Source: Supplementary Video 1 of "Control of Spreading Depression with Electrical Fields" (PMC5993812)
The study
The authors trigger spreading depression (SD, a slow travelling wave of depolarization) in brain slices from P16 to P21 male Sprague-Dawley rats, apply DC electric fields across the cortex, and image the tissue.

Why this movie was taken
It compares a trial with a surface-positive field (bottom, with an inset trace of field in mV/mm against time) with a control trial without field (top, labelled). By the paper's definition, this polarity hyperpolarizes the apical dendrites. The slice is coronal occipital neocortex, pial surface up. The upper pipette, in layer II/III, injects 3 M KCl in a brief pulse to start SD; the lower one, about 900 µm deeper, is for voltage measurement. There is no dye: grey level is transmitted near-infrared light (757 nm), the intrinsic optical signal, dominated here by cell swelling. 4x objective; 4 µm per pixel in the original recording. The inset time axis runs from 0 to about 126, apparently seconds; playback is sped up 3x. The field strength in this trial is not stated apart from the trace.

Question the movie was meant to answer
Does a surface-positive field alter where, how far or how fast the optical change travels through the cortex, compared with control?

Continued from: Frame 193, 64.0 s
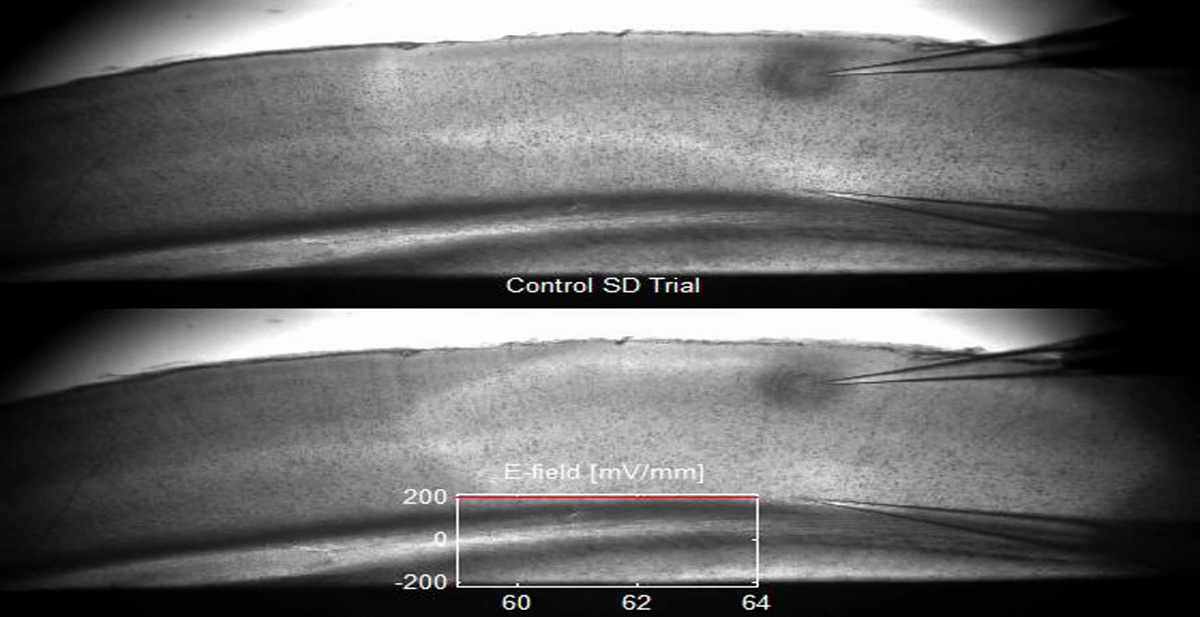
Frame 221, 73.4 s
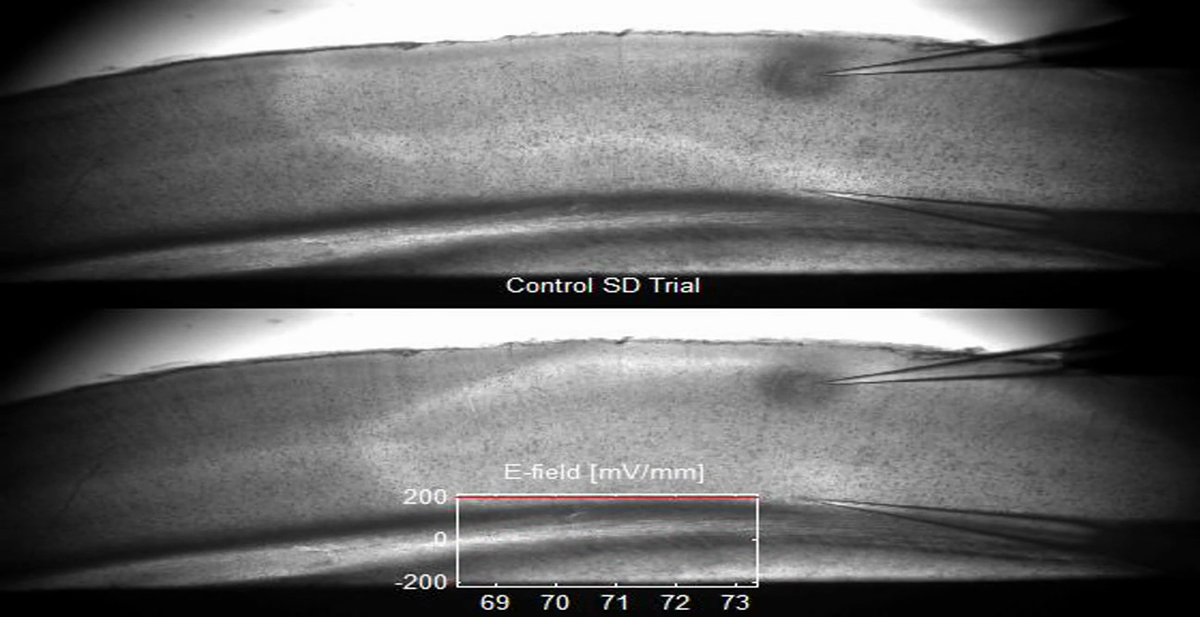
In the field trial spreading depression is losing pace, while control keeps recruiting steadily. The nose slows to about 1.5 mm/min and its rim stays faint; control's superficial front covers about twice the distance, at a little over 3 mm/min. Control crossed the same stretch of cortex earlier without a comparable slowdown, so local tissue properties alone are a poor explanation. Deeper routing, which brought no gain, now carries a clear cost. On the far side of the KCl site, however, the middle and deep wave leaves the field of view during this interval, so its later fate there cannot be judged.

The nose settles still deeper, and swelling tapers obliquely toward the pia on both sides of the KCl site, forming a dome under the sustained field. This symmetry supports a polarization effect over a one-sided injury. Cells below probably still regenerate K⁺ and glutamate release, but hyperpolarized apical dendrites contribute little, so each zone takes longer to ignite the next. In layer I the swollen edge withdraws by about another 0.1 mm on each flank, while in layers II/III it stands still. Beneath the dome, tissue around and below the KCl site is sinking to or below its resting brightness, probably through dendritic beading.

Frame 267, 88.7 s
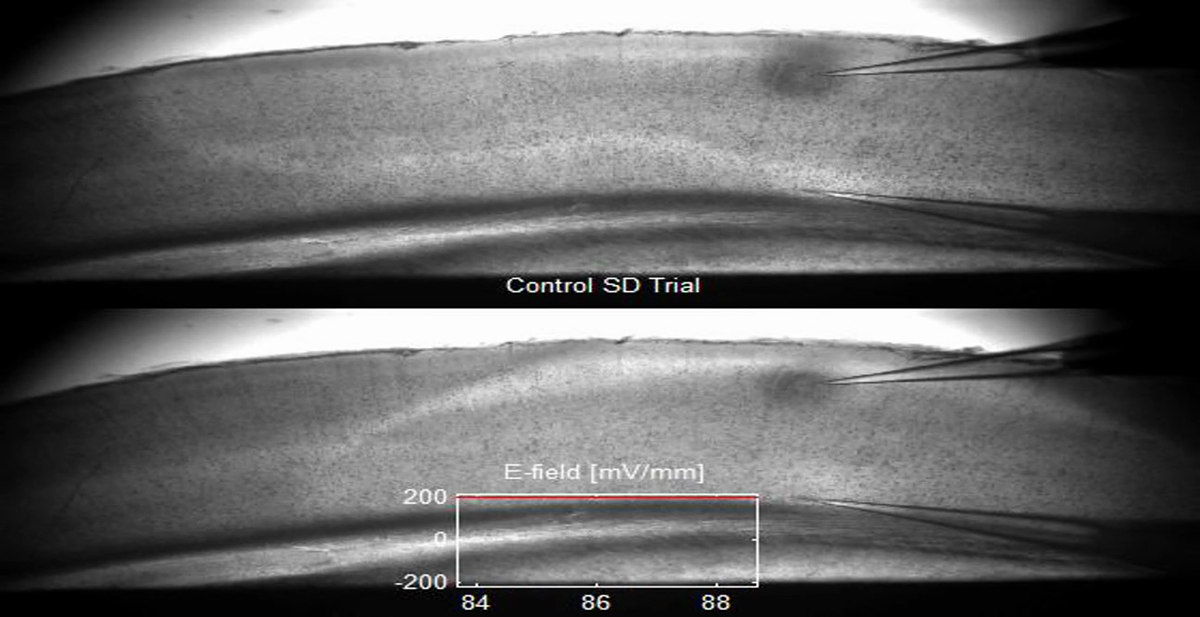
Spreading depression is close to failing along the visible flank of the field trial, while control still regenerates. Control's superficial front covers about 0.8 mm in these 15 s, roughly 3 mm/min throughout, and draws its band of deep swelling along behind it. The field trial's nose gains about half of that, slowing from about 2.5 to 1 mm/min and surviving only in the deepest grey matter, where its rim becomes too faint to follow by eye by about 86 s. Control crossed this same tissue at full pace, so the cortex there can support a wave.

Probably each zone now releases too little K⁺ and glutamate to outrun pumps and astrocytic uptake in the next, with hyperpolarized apical dendrites adding little inward current.

The oblique border is the field trial's clearest feature: a bright band where the wave stopped, with tissue beneath it falling below resting brightness, by about 10% under the KCl site. The cells that depolarized fully have probably moved on to beading, while those at the border stay swollen, perhaps because they were only partly depolarized. Control keeps a similar bright band at its own lower edge, where its wave dies out near the deepest layers, so such a standing border does not by itself need a field. Control's layer I also brightens a second time near the KCl site.

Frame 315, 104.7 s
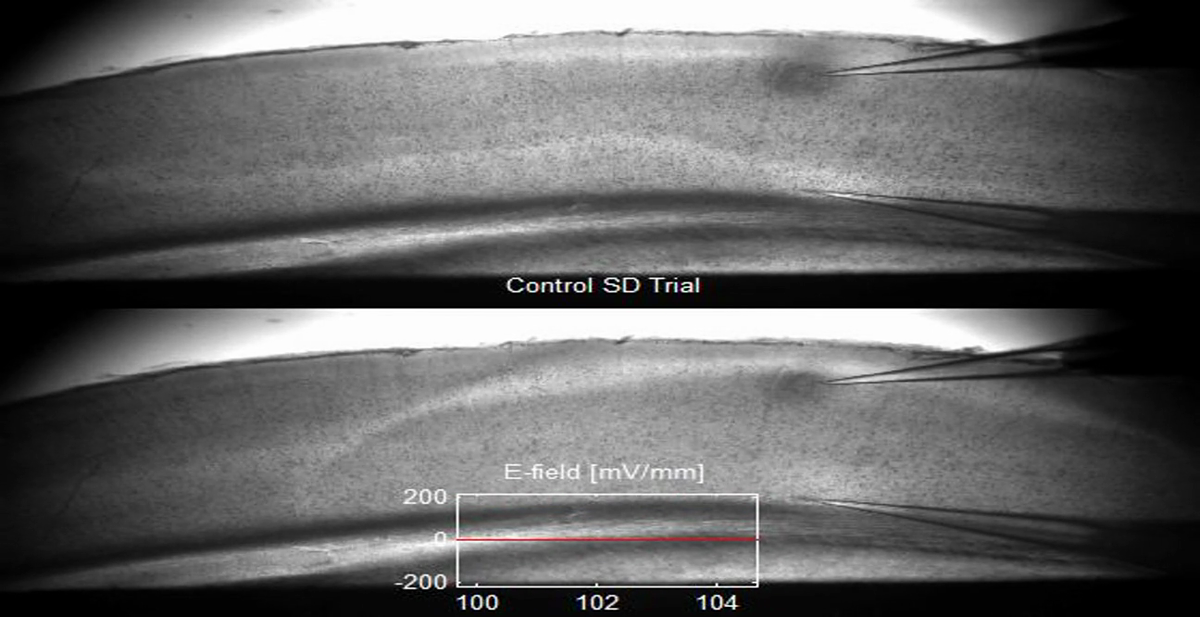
Releasing the field does not revive spreading depression. The trace falls from its plateau to zero between about 92.7 and 93.3 s, so apical dendrites should lose their imposed hyperpolarization almost at once. Yet over the next 11 s no new front invades the subpial wedge. The deepest edge of the nose creeps only about 0.1 mm in these 16 s, still decelerating, and does not pick up after release. The outer wedge was never recruited in this trial, so it should not be refractory. Neighbouring tissue has therefore probably repolarized or cleared enough K⁺ and glutamate that it can no longer ignite it, which supports the wave having failed on this flank.

There is no step in brightness at switch-off. The oblique border stays in place in layers II/III and below, so it looks like a lasting imprint of where cells swelled rather than something the field must hold. In layer I the swelling is recovering: near the KCl site it falls from about 43% to 26% above rest and its edge withdraws about 0.2 mm. That decline began before release and steepens only modestly around it.

Control's front keeps advancing at nearly 3 mm/min until it dims near the edge of view at about 98 to 105 s, leaving deep and subpial brightness behind. Without the field, the wave thus crossed the whole visible cortex.

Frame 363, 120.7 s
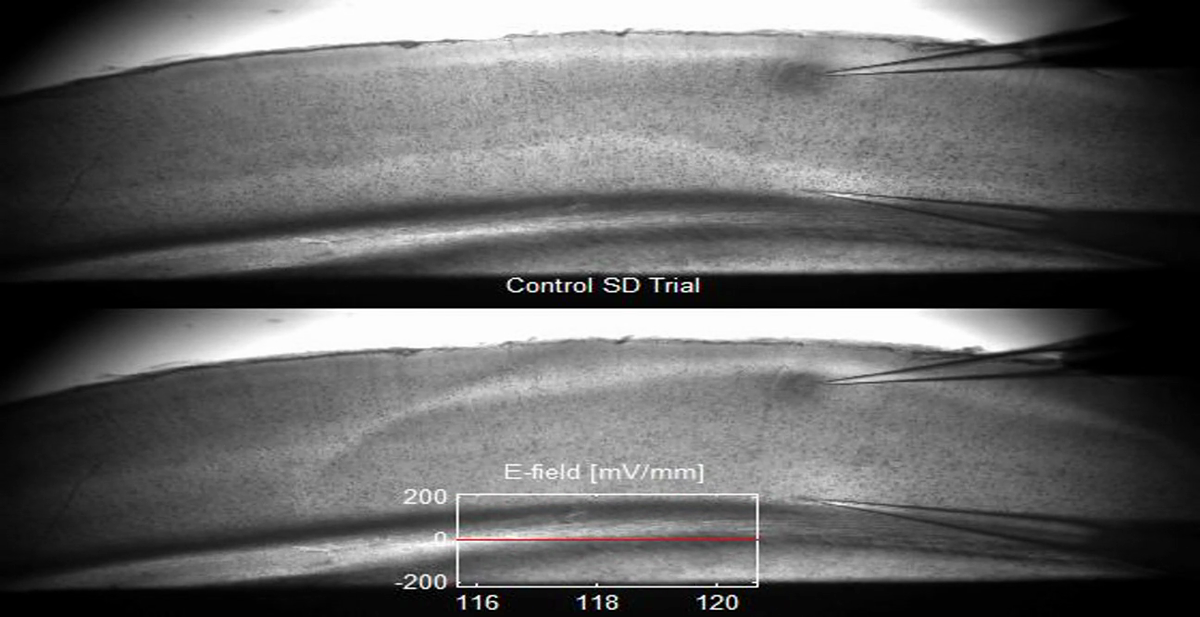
Neither cortex launches another wave, so spreading depression appears to have ended as a visible travelling event, and the tissue is in slow recovery. In the field trial, with the trace flat at zero for about 27 s since switch-off, the oblique border keeps its position in layers II/III and below but fades. Layer I changes more: near the KCl site its swelling halves, from about 26% to 13% above rest, and its bright edge withdraws some 0.7 mm. The subpial wedge is still not invaded, although apical tufts there have long been free of the imposed hyperpolarization. A wave merely held back by the field should have re-entered by now, so failed regeneration remains the better explanation.

Tissue beneath the border keeps darkening below rest, to more than 10% near the KCl site, which fits dendrites that are still beaded. Pumps probably restore ion gradients faster than swollen cells and distorted dendrites regain their shape, though lingering depolarization cannot be excluded without voltage. Control likewise retains deep-layer brightness, its layer I brightens further away from the KCl site, and both KCl cores stay dark.

In this pair, the field steered the wave deeper, then slowed and probably stopped it on the flank that stays in view; one comparison cannot show how reproducible that is.

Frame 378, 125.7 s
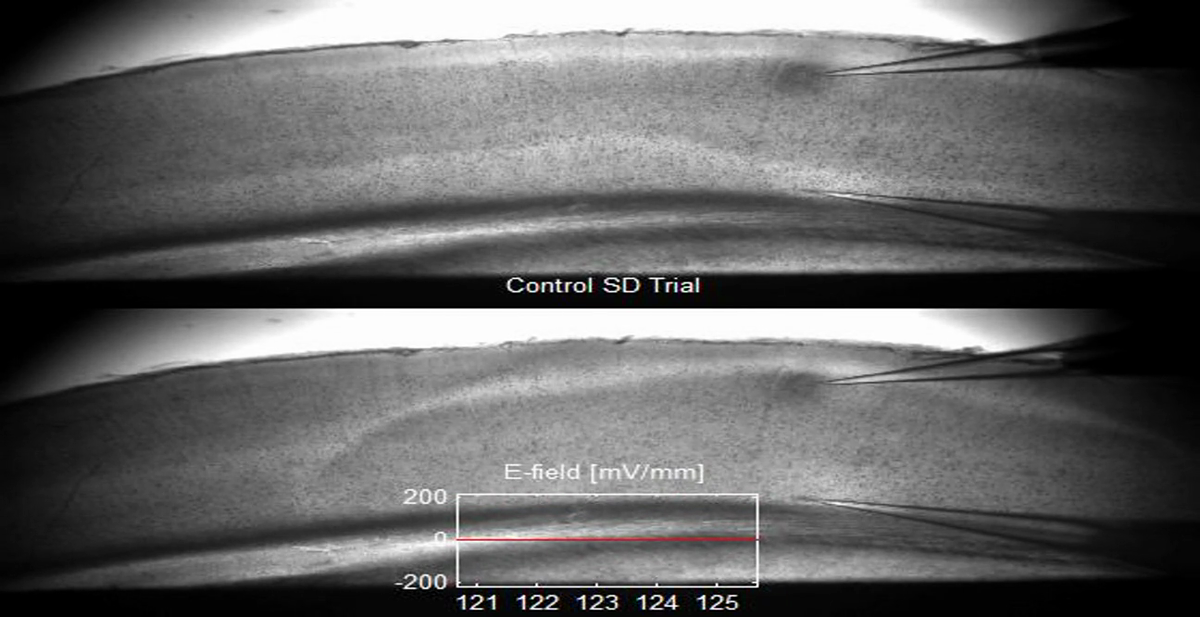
Neither cortex launches anything new over these last 5 s: the field trace stays at zero, and the oblique border, control's deep-layer brightness and both dark KCl cores hold their places. Only a slow drift continues, with layer I near the KCl site in the field trial losing about 3% more of its brightness. The structural aftermath of spreading depression therefore outlasts the travelling wave. Swollen cells and distorted dendrites probably need minutes to recover, so the recording ends before the tissue returns to its resting optical state.

The subpial wedge remains uninvaded about 32 s after switch-off, which again fits a wave that failed under the field rather than one waiting behind it. I earlier said this wedge should not be refractory because it was never visibly recruited in this trial. If control was run first in the same slice, some residual refractoriness from that wave is possible. The two fronts' nearly identical speeds before the field argue against a strong effect, but repeated trials in alternating order would be needed to settle it.

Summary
Spreading depression regenerates itself: depolarizing neurons release K⁺ and glutamate, recruit neighbours, and swell with glia. After a resting baseline, KCl ignited waves at 18 s (field trial) and 19 s (control). Until about 43 s both ran along the superficial layers at about 3 mm/min and deepened in step, more slowly. Distances allow for the picture's sideways stretch. At field onset (43 to 44.8 s, to about 190 mV/mm) cortex ahead of the wave brightened by 4–5% in layers II/III and the middle layers, hardly in layer I, and the wave plunged into the deep layers. Its layer I front slowed by 48 s and stalled by 57 s, when the nose led in the middle layers. The nose slowed to about 1.5 mm/min by 73 s and nearly stopped in the deepest grey matter around 90–100 s. Control crossed the visible cortex by about 105 s. Probably hyperpolarized apical dendrites supplied too little inward current for regeneration. Switch-off near 93 s revived nothing; the layer I swelling then faded, while deeper optical traces persisted to 125.7 s.

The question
Yes, in this pair, but the movie answers only partly. Location: the fronts match in every layer at 40.0 s; by 52.3 s the field-trial front is blunt and deeper, and at 88.7 s an oblique bright border separates invaded cortex from the subpial wedge. Distance: swelling stopped about 1.6 mm from the KCl site in layer I and 3 mm in the deepest layers, while control passed 4 mm. Speed: under the field the wave slowed first in layer I, briefly quickened at depth, then slowed everywhere as control kept about 3 mm/min. The pre-field match and the same shape on both flanks strengthen causality. One pair, a probable control-first order in the same slice, a small trace offset before the field, the covering inset and no shown voltage leave reproducibility and true electrical failure unsettled. On the far side the deep wave left the view by about 73 s, so arrest was seen on one flank only.

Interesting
First, cortex not yet reached by the wave responded to the field itself: layers II/III brightened within about a second, then fell below rest by the end of the field, while the deepest layers kept brightening slowly (43 to 93 s). The response is certain; firing-driven swelling of depolarized cells is a guess. Applying the field without KCl, with and without blockers of spiking and glutamate receptors, would test it.

Second, bright bands persisted where waves stopped: along the field trial's oblique border and along control's lower edge (88.7 to 125.7 s). Tissue that was fully crossed mostly returned to rest or darkened. Partly depolarized cells may stay swollen without going on to bead. The pattern is clear, the mechanism not. Voltage and K⁺ recordings across each border, with two-photon imaging of dendrites, would test it.

Third, beneath the dome the field trial's tissue sank more than 10% below rest over a wider area than in control, while its layer I stayed swollen far longer, up to nearly 50% above rest at 73 s. Sustained depolarization of deep dendrites may promote beading, with hyperpolarized tufts spared. I am fairly confident of the difference, less of the cause, because this site began darker and responded more strongly before the field. Reversing trial order and imaging labelled dendrites in both layers would separate these.

